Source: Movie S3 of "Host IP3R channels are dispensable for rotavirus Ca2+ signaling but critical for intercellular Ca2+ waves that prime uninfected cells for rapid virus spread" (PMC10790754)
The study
The authors ask what the host IP3 receptor (IP3R), a calcium release channel of the endoplasmic reticulum, does in calcium signaling, replication and spread during rotavirus infection. They use CRISPR/Cas9 to target all three IP3R genes in MA104 monkey kidney cells.

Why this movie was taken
It is part of the functional testing of the edited line; no virus is involved. All cells express the cytosolic calcium sensor GCaMP6s (green, brighter when calcium rises). Four panels: left, parental MA104; right, MA104-IP3R-TKO (triple knockout); top, ADP (50 µM in the paper), which activates P2Y purinergic receptors; bottom, AC55541 (0.75 µM), an agonist of the receptor PAR2. Monolayers are in calcium-free buffer. Per the methods, about 30 s of baseline is filmed before agonist is added, then about 2 min more; the exact time of addition is not marked in the frames shown. Widefield fluorescence. Each panel has its own clock, from 0 to about 120-126 s; 64 frames, so roughly 2 s per frame. Scale bars 50 µm.

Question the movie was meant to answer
Does cytosolic calcium change after each agonist in each cell line, and if so when, how much and in which cells?

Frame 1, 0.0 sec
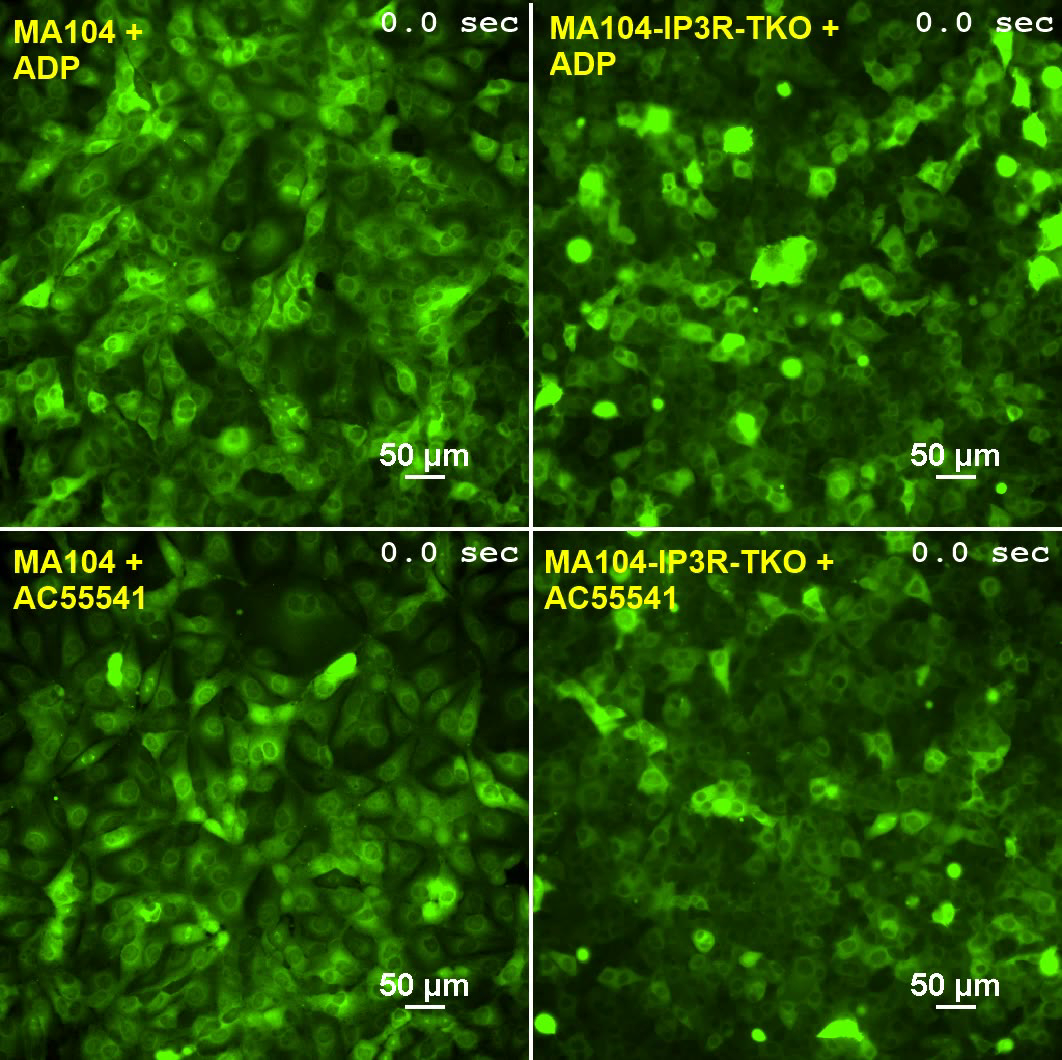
These epithelial monolayers are at rest, before agonist should have been added. At rest, pumps and exchangers keep cytosolic calcium near 100 nM, while SERCA loads the endoplasmic reticulum to far higher levels. ADP on P2Y receptors and AC55541 on PAR2 normally converge through Gq on phospholipase C, which cuts PIP2 to make IP3; IP3 opens IP3R and stored calcium spills into the cytosol. Because the buffer lacks calcium, influx cannot contribute, so any rise must come from internal stores, and the knockout asks whether IP3R is the required exit. Two receptors sharing this step also guard against a defect in just one of them.

GCaMP6s fills the cytoplasm and leaves many nuclei as darker ovals, as expected for a sensor largely excluded from the nucleus. Parental cells glow dimly to moderately, with cell-to-cell differences that probably reflect sensor expression as much as calcium, which one frame cannot separate. Most knockout cells are also dim, but scattered rounded cells and clumps, especially in the ADP field, are very bright; these may be dying, calcium-overloaded or high-expressing cells. Each cell's change from its own baseline is therefore the meaningful readout, and already saturated cells could hide a rise.

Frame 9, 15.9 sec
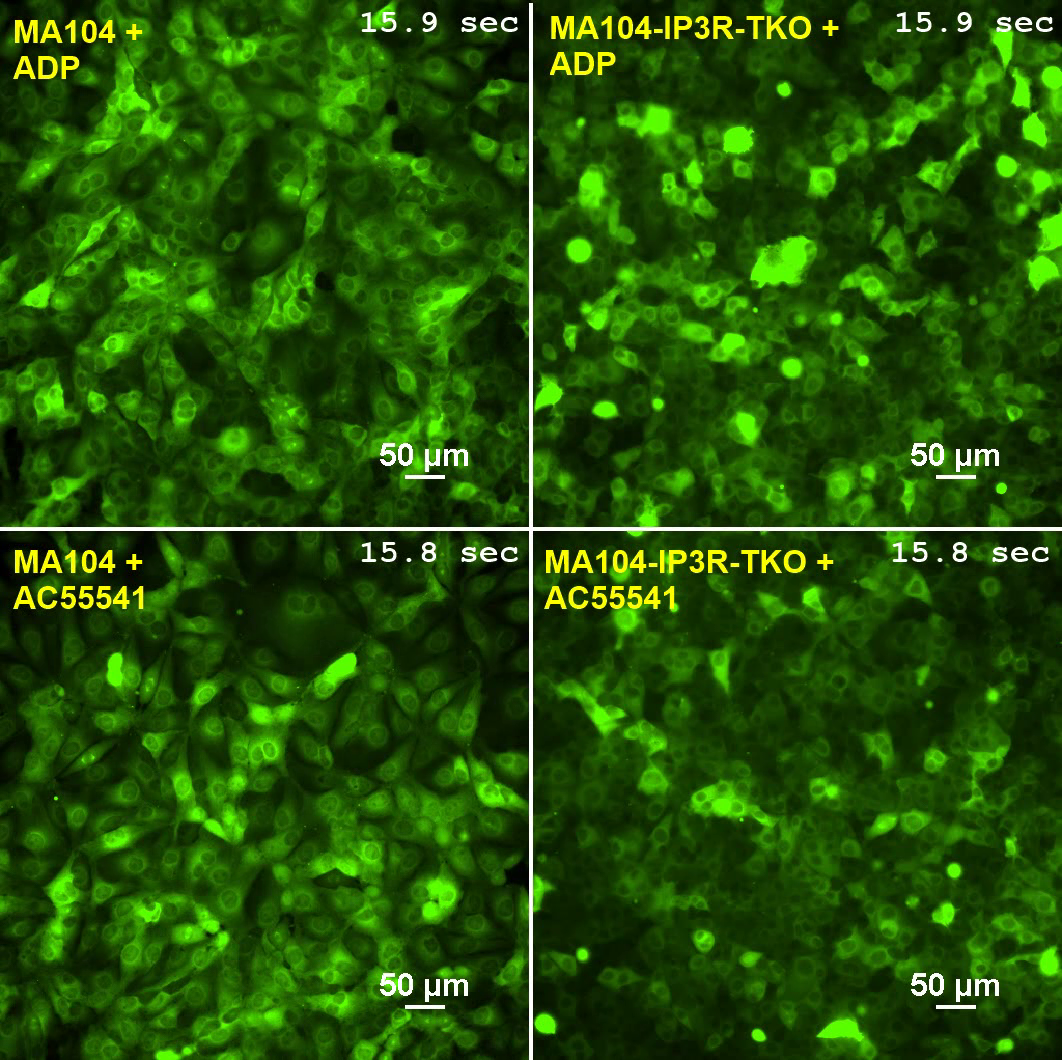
All four monolayers are still at rest, with no clear cytosolic calcium rise in either line. This fits the roughly 30 s of baseline planned before agonist. Pumping and leak are evidently close to balance in most cells: no spontaneous flash or cell-to-cell wave stands out, and GCaMP6s brightness is nearly flat. Two whole fields, the parental cells awaiting AC55541 and the knockout cells awaiting ADP, do creep up smoothly by about 6-8%, which could be slow focus drift or a slight rise in resting calcium, but not release.

The uneven brightness among neighbours also persists, as expected if much of it reflects sensor expression, although steady differences in resting calcium would look the same. The very bright rounded knockout cells stay bright without flickering, so they are not undergoing transients; high expression or sustained calcium overload both remain possible. Because this quiet period precedes the expected stimulus, it says nothing yet about whether the knockout has lost IP3-driven release. It does give each cell a stable reference, so a later abrupt, widespread rise would be hard to attribute to spontaneous activity.

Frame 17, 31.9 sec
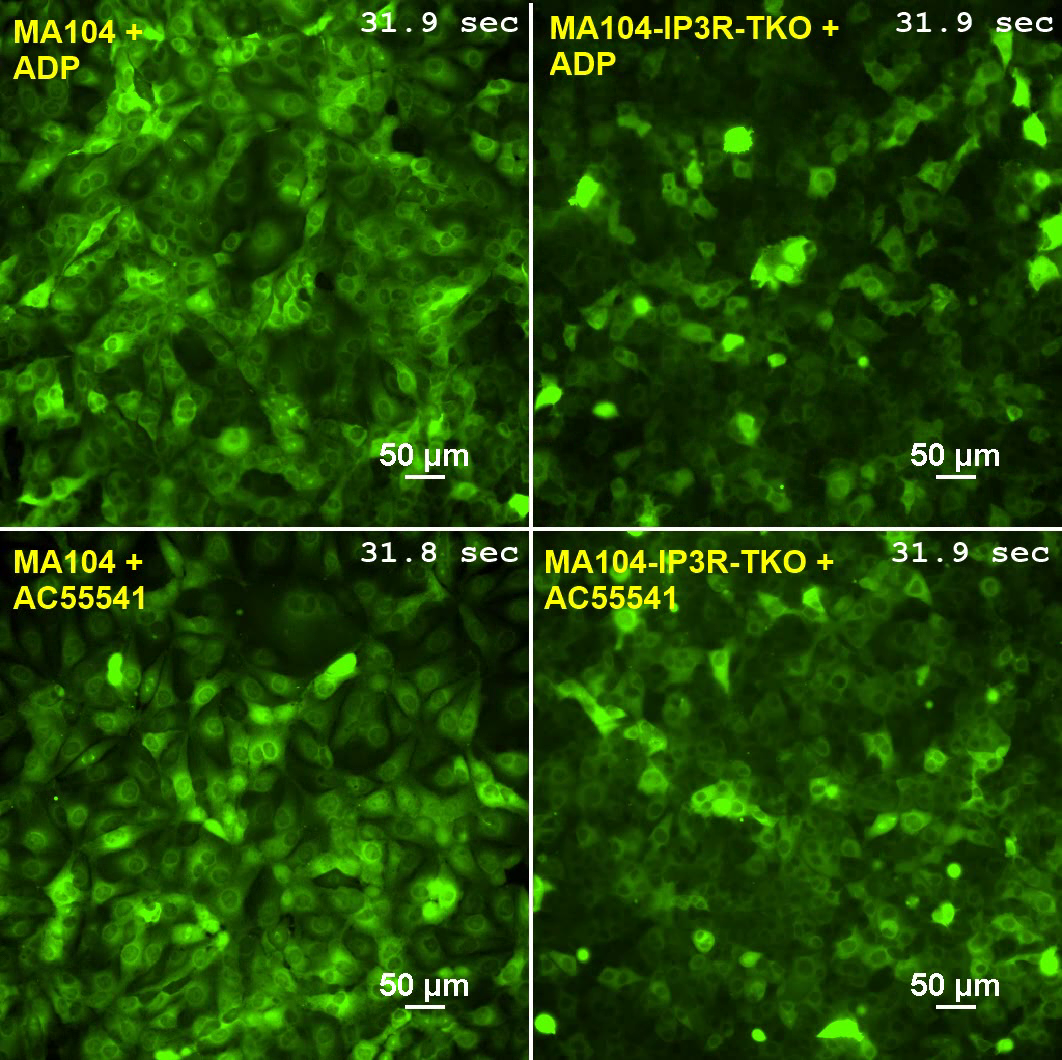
Agonist solution has probably just reached three of the four monolayers, and the knockout cells in ADP show no calcium rise. Between 27.8 and 29.8 s, several very bright rounded knockout cells vanish or shift abruptly and the large clump rearranges, while most attached neighbours hold position. Calcium release would brighten cells in place, so this is more likely fluid flow dislodging loosely held cells. Calcium-free buffer can weaken cadherin junctions, and dying cells detach easily. These bright cells are therefore partly loose material rather than members of the monolayer, which makes them poor reporters of the response.

The attached knockout cells also dim by about a third, bright and faint ones in proportion. An optical effect of the added fluid or a focus shift could explain this, so it need not mean calcium fell. The parental cells awaiting AC55541 brighten about 5% at 29.8 s and then dim, by 14% along one edge but hardly at all along the opposite one at 31.8 s, as if solution were sweeping across them. In the ADP-treated parental field, a few cells near the edges are brighter at 31.9 s, plausibly the first release, but no general rise has begun. The AC55541 knockout field alone is undisturbed, so it may not have received agonist. IP3R dependence remains untested.

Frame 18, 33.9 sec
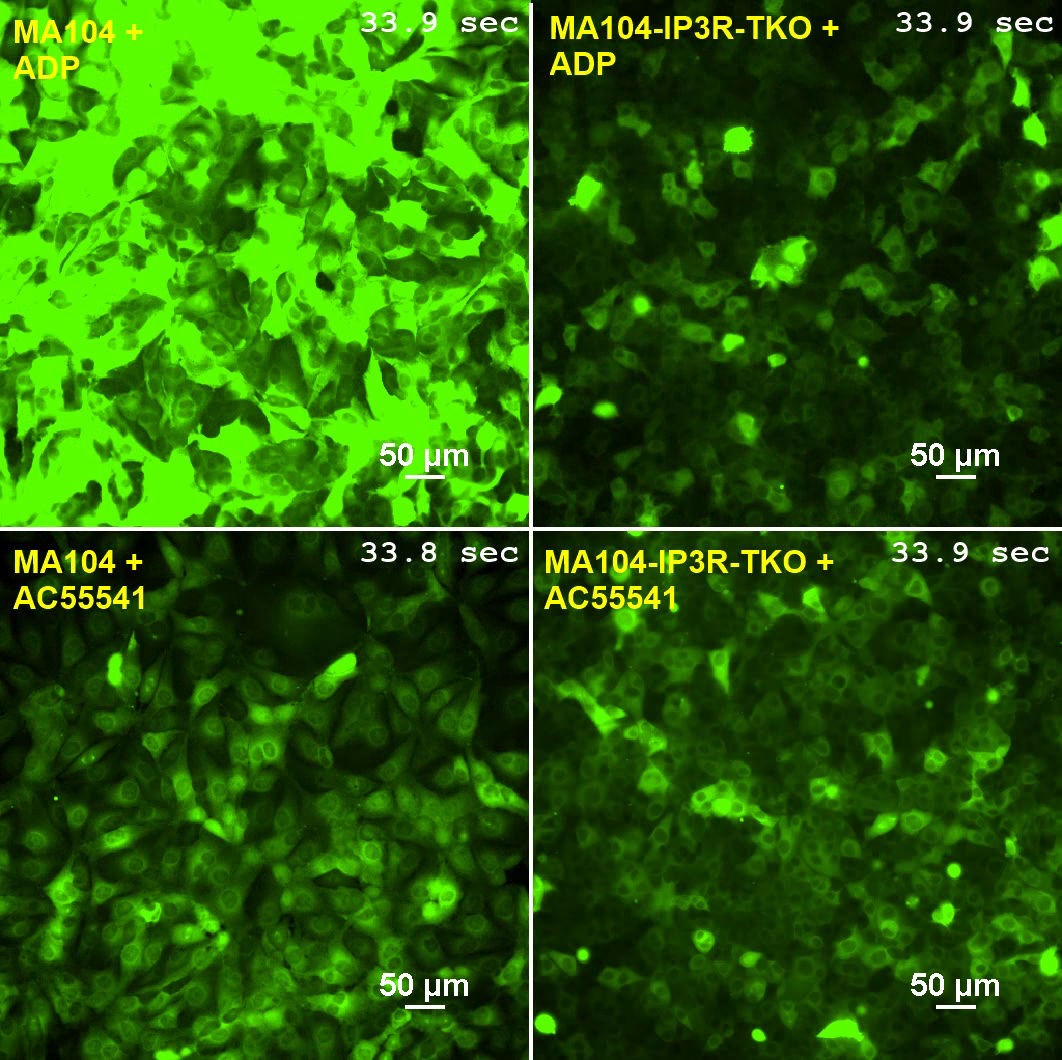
The ADP-treated parental monolayer has begun a massive calcium release. Within one 2 s interval most of its cells brighten, and nearly half of the monolayer reaches or approaches the top of the GCaMP6s display, so cytosolic calcium has risen steeply. With no calcium in the buffer, the ER is the likely source. The suddenness fits IP3R behaviour known from other cells: IP3 builds to a threshold, then released calcium opens neighbouring receptors. Saturation hides the peak.

Groups of parental cells stay near baseline or only partly raised right beside saturated ones. Such sharp borders suggest that each cell fires by its own threshold, with little immediate spread through gap junctions; the lagging cells may be delayed or have fewer P2Y receptors. The earlier brighter edge cells were plausibly the first responders.

Attached knockout cells in ADP do not brighten; they go on dimming slightly. If the disturbance at about 29 s was the addition, they have had comparable exposure, which favours lost IP3R release, though a delayed response remains possible. Neither AC55541 monolayer has responded. Its parental cells are still dimming, by about a quarter near one edge and a tenth at the other, as solution probably spreads over them; its knockout cells remain undisturbed, so PAR2 signalling is untested there.

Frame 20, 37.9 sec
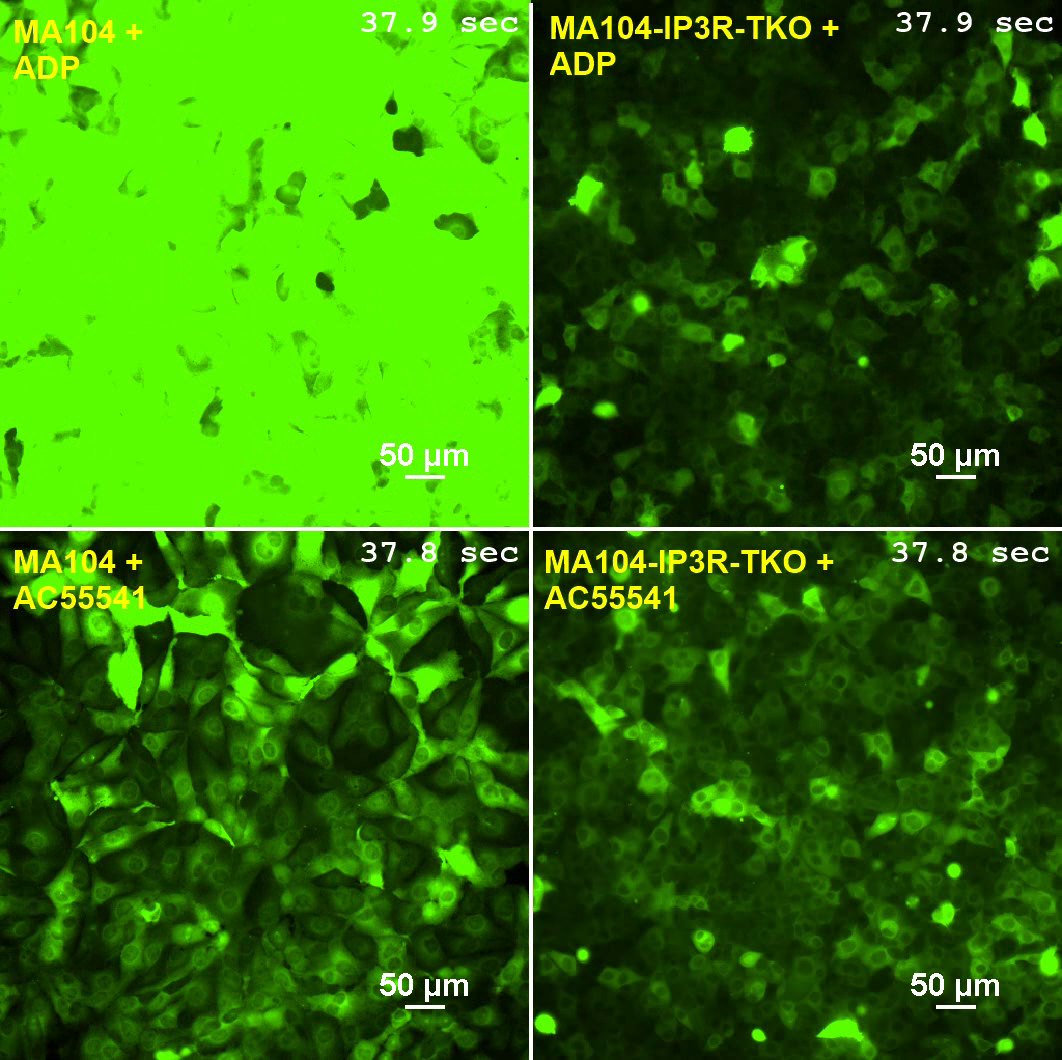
The parental cells are now releasing calcium through both receptors. In ADP, nearly all cells that were silent at 33.9 s saturate GCaMP6s within 2-4 s, most by 35.9 s, so they were delayed rather than unresponsive. Differences in receptor number or IP3 build-up probably set each cell's lag. The few cells still dark may lack sensor or respond weakly.

In AC55541, PAR2 signalling has begun: parental cells along one edge brighten at 35.8 s, then more join there and in scattered spots further in by 37.8 s. This is the same edge where the monolayer dimmed first, some 4 s earlier, so agonist solution arriving from that side is a good explanation for the order. Very large, spread cells stay dark against bright neighbours, which argues against calcium simply passing from cell to cell, though low sensor expression could also hide a response.

Neither knockout monolayer rises. In ADP, the knockout cells have probably had agonist for about 8 s, longer than the parental cells needed, which fits loss of the IP3R exit. In AC55541, the knockout field has shown none of the disturbance seen in the other three, so its agonist may not have arrived and its silence is not yet evidence.

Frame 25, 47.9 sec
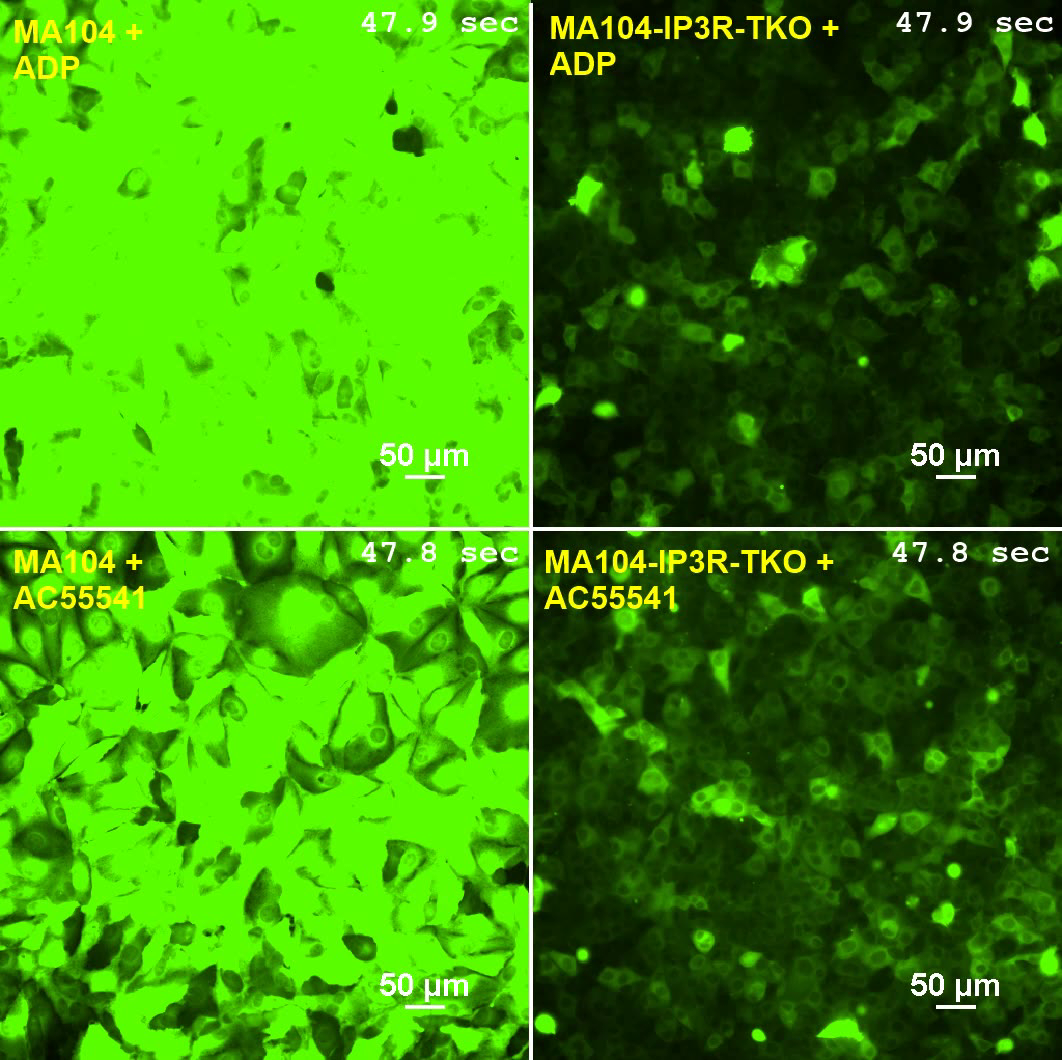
The PAR2 response is now recruiting most of the parental monolayer, but over about 12 s rather than the few seconds ADP needed. Between 37.8 and 47.8 s, parental cells in AC55541 saturate GCaMP6s one or a few at a time, broadly away from the first responding edge, with early patches deeper in and laggards beside firing neighbours. Cells near that edge respond typically at about 40 s and those at the far side about 8 s later, whereas the preceding dimming crossed in roughly 4 s. Arrival order therefore probably sets the direction, and gradual agonist build-up with cell-specific IP3 thresholds adds the rest; a contribution from gap junctions or released ATP is not excluded. The very large cell that was dark brightens by 39.8 s, so it was delayed, and its earlier darkness is weaker evidence against cell-to-cell spread than I suggested.

In ADP, two more dark parental cells fire by about 42 s, while a few saturated cells dim enough to show their nuclei again, probably as SERCA and plasma-membrane pumps clear calcium. Most remain saturated, hiding any early decline.

Neither knockout monolayer responds. In ADP, about 18 s after the probable addition, this strengthens the case for lost IP3R release; in AC55541, the knockout field is still undisturbed and may not yet contain agonist.

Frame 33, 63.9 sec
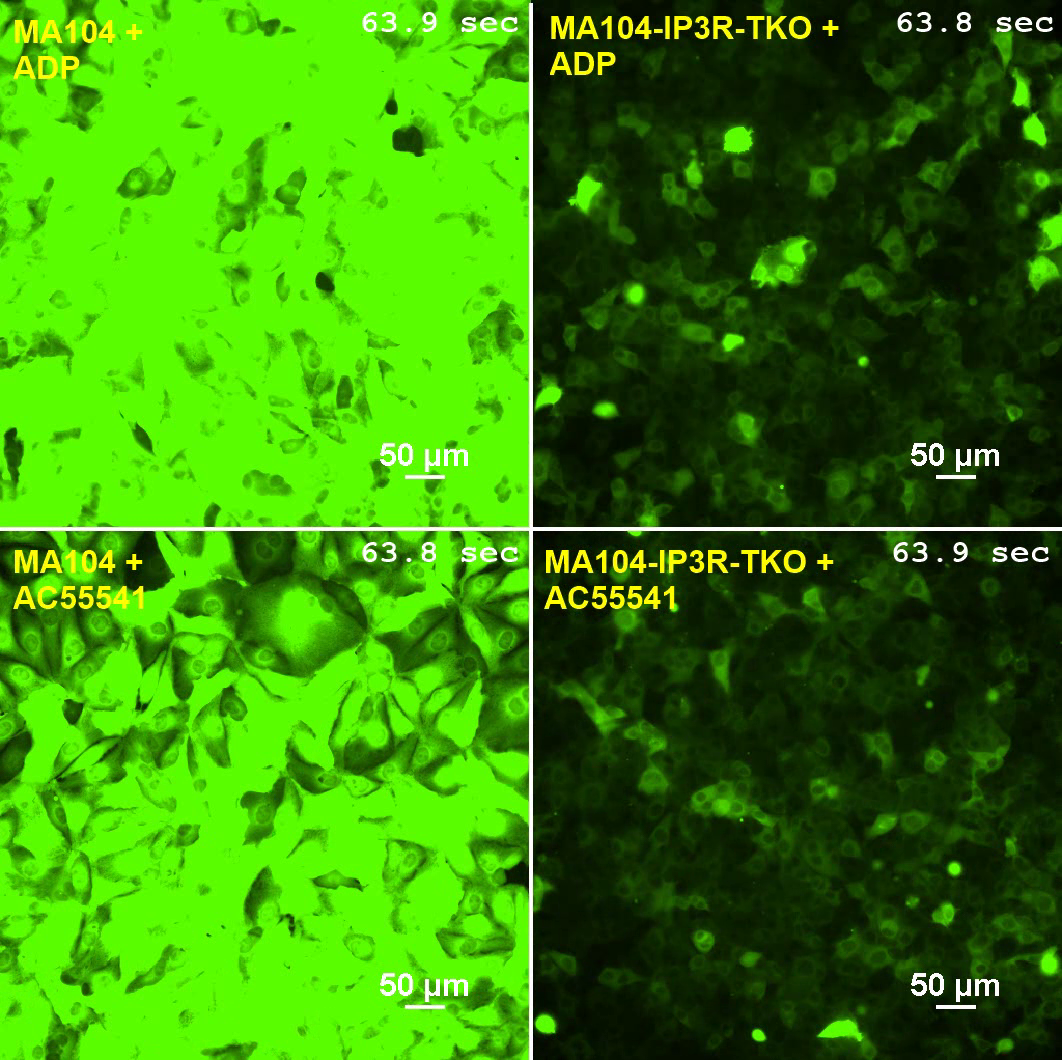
The PAR2 response is now moving into recovery while its last recruits are still firing. In AC55541, the parental laggards far from the first responding edge saturate GCaMP6s mostly by 54 s, with stragglers following up to about 64 s. Meanwhile many early responders dim and their nuclei become distinct again, and a spindle-shaped cell that fired by about 46 s is losing its signal. SERCA and plasma-membrane pumps are probably outpacing release as IP3 falls or IP3R inactivates; without external calcium, influx cannot sustain the signal. Cells thus follow staggered rise-and-fall courses.

In ADP, more parental cells dim, but most stay saturated. Two cells near the margin of the field have already released again: their nuclei reappear and then vanish under returning GCaMP6s signal, with peaks near 52 and 62 s in one cell and a second peak near 62 s in the other. Their ER must have kept or recaptured enough calcium to fire twice without influx.

No knockout cell fires in either field. From 51.9 s, however, the AC55541 knockout monolayer dims throughout, losing about a third of its brightness by 60 s, and some bright rounded cells fade or vanish, as in the earlier disturbances. Fluid addition or a focus shift is likelier than falling calcium. This is probably when agonist reached that field, so its test begins only now.

